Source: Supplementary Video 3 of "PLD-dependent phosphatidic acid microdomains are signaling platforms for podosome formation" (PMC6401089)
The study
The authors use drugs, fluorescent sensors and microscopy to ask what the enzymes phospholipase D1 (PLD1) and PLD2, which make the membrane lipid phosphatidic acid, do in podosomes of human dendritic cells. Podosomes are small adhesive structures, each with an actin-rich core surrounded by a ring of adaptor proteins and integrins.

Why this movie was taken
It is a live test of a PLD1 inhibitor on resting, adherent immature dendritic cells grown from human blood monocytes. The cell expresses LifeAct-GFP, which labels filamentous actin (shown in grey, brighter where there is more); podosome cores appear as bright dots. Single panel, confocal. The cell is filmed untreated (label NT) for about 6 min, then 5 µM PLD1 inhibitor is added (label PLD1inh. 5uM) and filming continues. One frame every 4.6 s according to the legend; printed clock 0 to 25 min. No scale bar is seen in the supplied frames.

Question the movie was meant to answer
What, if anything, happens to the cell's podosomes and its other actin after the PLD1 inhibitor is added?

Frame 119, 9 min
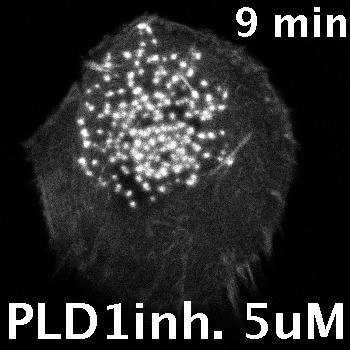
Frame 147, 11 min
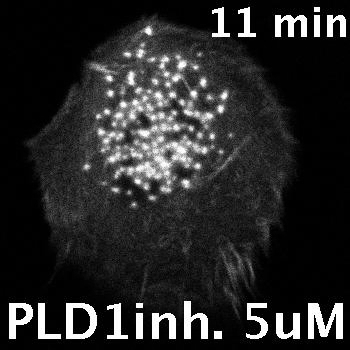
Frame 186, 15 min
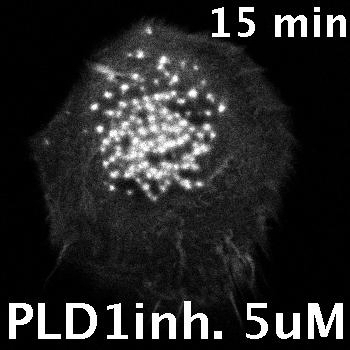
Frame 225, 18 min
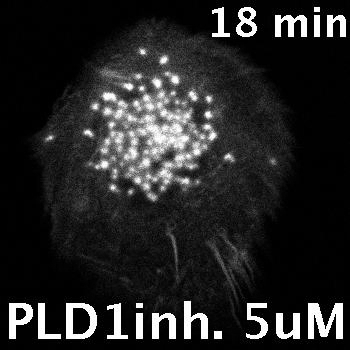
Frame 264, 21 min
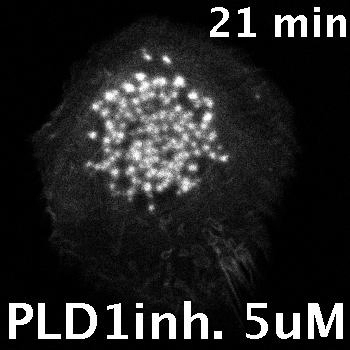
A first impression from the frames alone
Actin foci come back at sites that held a focus before: possible site memory outside the array. Seen: a bright core sits on the flank fibre at about 8-9 min (frames 107-119) and is gone by about 10-11 min. At about 17 min (frame 213) a new focus appears at almost the same place, within roughly one core diameter by eye. On the opposite flank, the outermost focus grows from about 14 min (frame 178) and is lost by about 21 min. A small focus is then present at nearly the same place from about 24 min (frames 302-311). All of this follows the dish displacement, so the positions are comparable. The notes list these as separate births and deaths and do not remark on the coincidence. Inference: the actin core may dissolve while an integrin, adaptor or lipid platform, or a matrix feature, stays behind and re-seeds it. With few events, chance and focus flicker are not excluded.

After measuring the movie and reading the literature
Lost podosomes often return to old spots
In one dendritic cell filmed under a PLD1 inhibitor, 13 of 19 new actin dots that formed on emptied ground appeared where a dot had been before, repeating a behaviour already described in dendritic cells and linked there to a lasting integrin framework that was not imaged here.

What marks a returning site cannot be tested in this movie: no integrin, adaptor or substrate is imaged. Nor can a role for PLD1 be tested, for lack of a vehicle control with enough births.

Podosome cores are short-lived, so whether a new one picks a fresh place or an old one hints at what lies beneath. The first reader saw two reuses. On the fibre flank the core had been present from frame 1 at the array edge, faded slowly until about frame 190, and was replaced from frame 204-207 some 2-4 px away. The fibre remained throughout and the new core condensed on its curved end. The site never passed my vacancy criterion, and no memory beyond the surviving cable is needed. At the opposite margin the focus truly vanished and another appeared at frame 295, but about 3 px from the first focus's birthplace and about 7 px from where it had drifted and died. A platform left under the dying core predicts the reverse; a substrate spot or the nearby cell corner fits better.

Two events prove little, so I tested every birth on ground vacant for a minute. Thirteen of 19 fell within 3 px of a former core, against 3.9 expected nearby. Planted random sites ran about 1.4 times above expectation, not enough to close that gap, and planted repeats were recovered. Three isolated sites returned within about 1.5 px, two after 13-14 min, yet each alone is compatible with local chance (0.09-0.50). The far subset, 5 of 8, drops to 3 of 7 and loses significance with a stricter cut. Six of 19 births were not at old sites. Packing probably helps inside the array. Several sites returned almost together; sharpness stayed flat then, which argues against refocusing without excluding it.

Among five other movies opened, one shows the excess clearly, the second PLD1-inhibitor cell in TIRF (5 of 9 vs 0.5); one is equivocal (7 of 28) and three do not show it, with few births.

The source paper's text, captions and Fig. 2 do not report it; the picture of Fig. S8 was not viewed, though its movie was measured. The behaviour is known: in mouse dendritic cells beta2 integrin and kindlin-3 outlast actin cores, and about 17% of sites host a returning core. What may be left as new is reuse of isolated sites outside a retracted array, two cases with long gaps in one cell. Imaging integrin, vinculin and the substrate through the gap would decide between platform, matrix and cable.

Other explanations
1. Fixed substrate feature, about 0.2. For: B at its birthplace; near-exact returns after long gaps. Against/untested: substrate not imaged.
2. Actin cable or cell-geometry anchoring, about 0.2 overall and the likeliest for A, plausible for B. For: A forms on the end of a surviving fibre; B sits near the cell corner at constant edge distance. Against: (130,83) and (77,221) show no evident fibre by eye.
3. Packing: neighbours fix where a hole refills. Probably contributes inside the array (11 of 19 births lay within about 12 px of another core). Cannot explain the far foci, but those are only 5/8, or 3/7 with the strict cut.
4. Chance: about 0.05-0.1 for the whole set; not excluded for A or B alone, nor for any single long-gap return.
5. Cores only left focus, about 0.1. For: five sites returned within about 12 frames (f288-300) as rim ruffles reappeared. Against: array sharpness (0.41-0.44) and core amplitude flat, and the excess in TIRF Video 8. No z-stack, so not excluded.
6. Drift or display artefact: excluded.

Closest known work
PMC4179490 (J Cell Sci 2014), opened. Same: dendritic cells, LifeAct, cores reappear at the same location 'after long periods of time', 17±3% of sites (810 podosomes); beta2 integrin and kindlin-3 outlast cores. Differs: mouse cells, no PLD drug, returns within a stable integrin array. Left as new: only returns at isolated sites outside the retracted array, two of them after 13-14 min, in one human cell. 
Seen as search openings only, not opened: PMC10202956, PMC3037472, PMC5765046, PMC5802837; podosome oscillation, turnover or fission.

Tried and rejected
The first recurrence test admitted dim, flickering foci, so it was replaced by a strict vacancy test, calibrated in a check (negatives slightly above expectation). Site (172,87), suspected by eye, did not clearly return. Foci at (163,271) and (95,255), and site B's first focus, arose where no core had been. Comparing drugs rejected as underpowered. Births are treated as independent though some are synchronous, and the brightness cuts were chosen by me, so p values are optimistic.

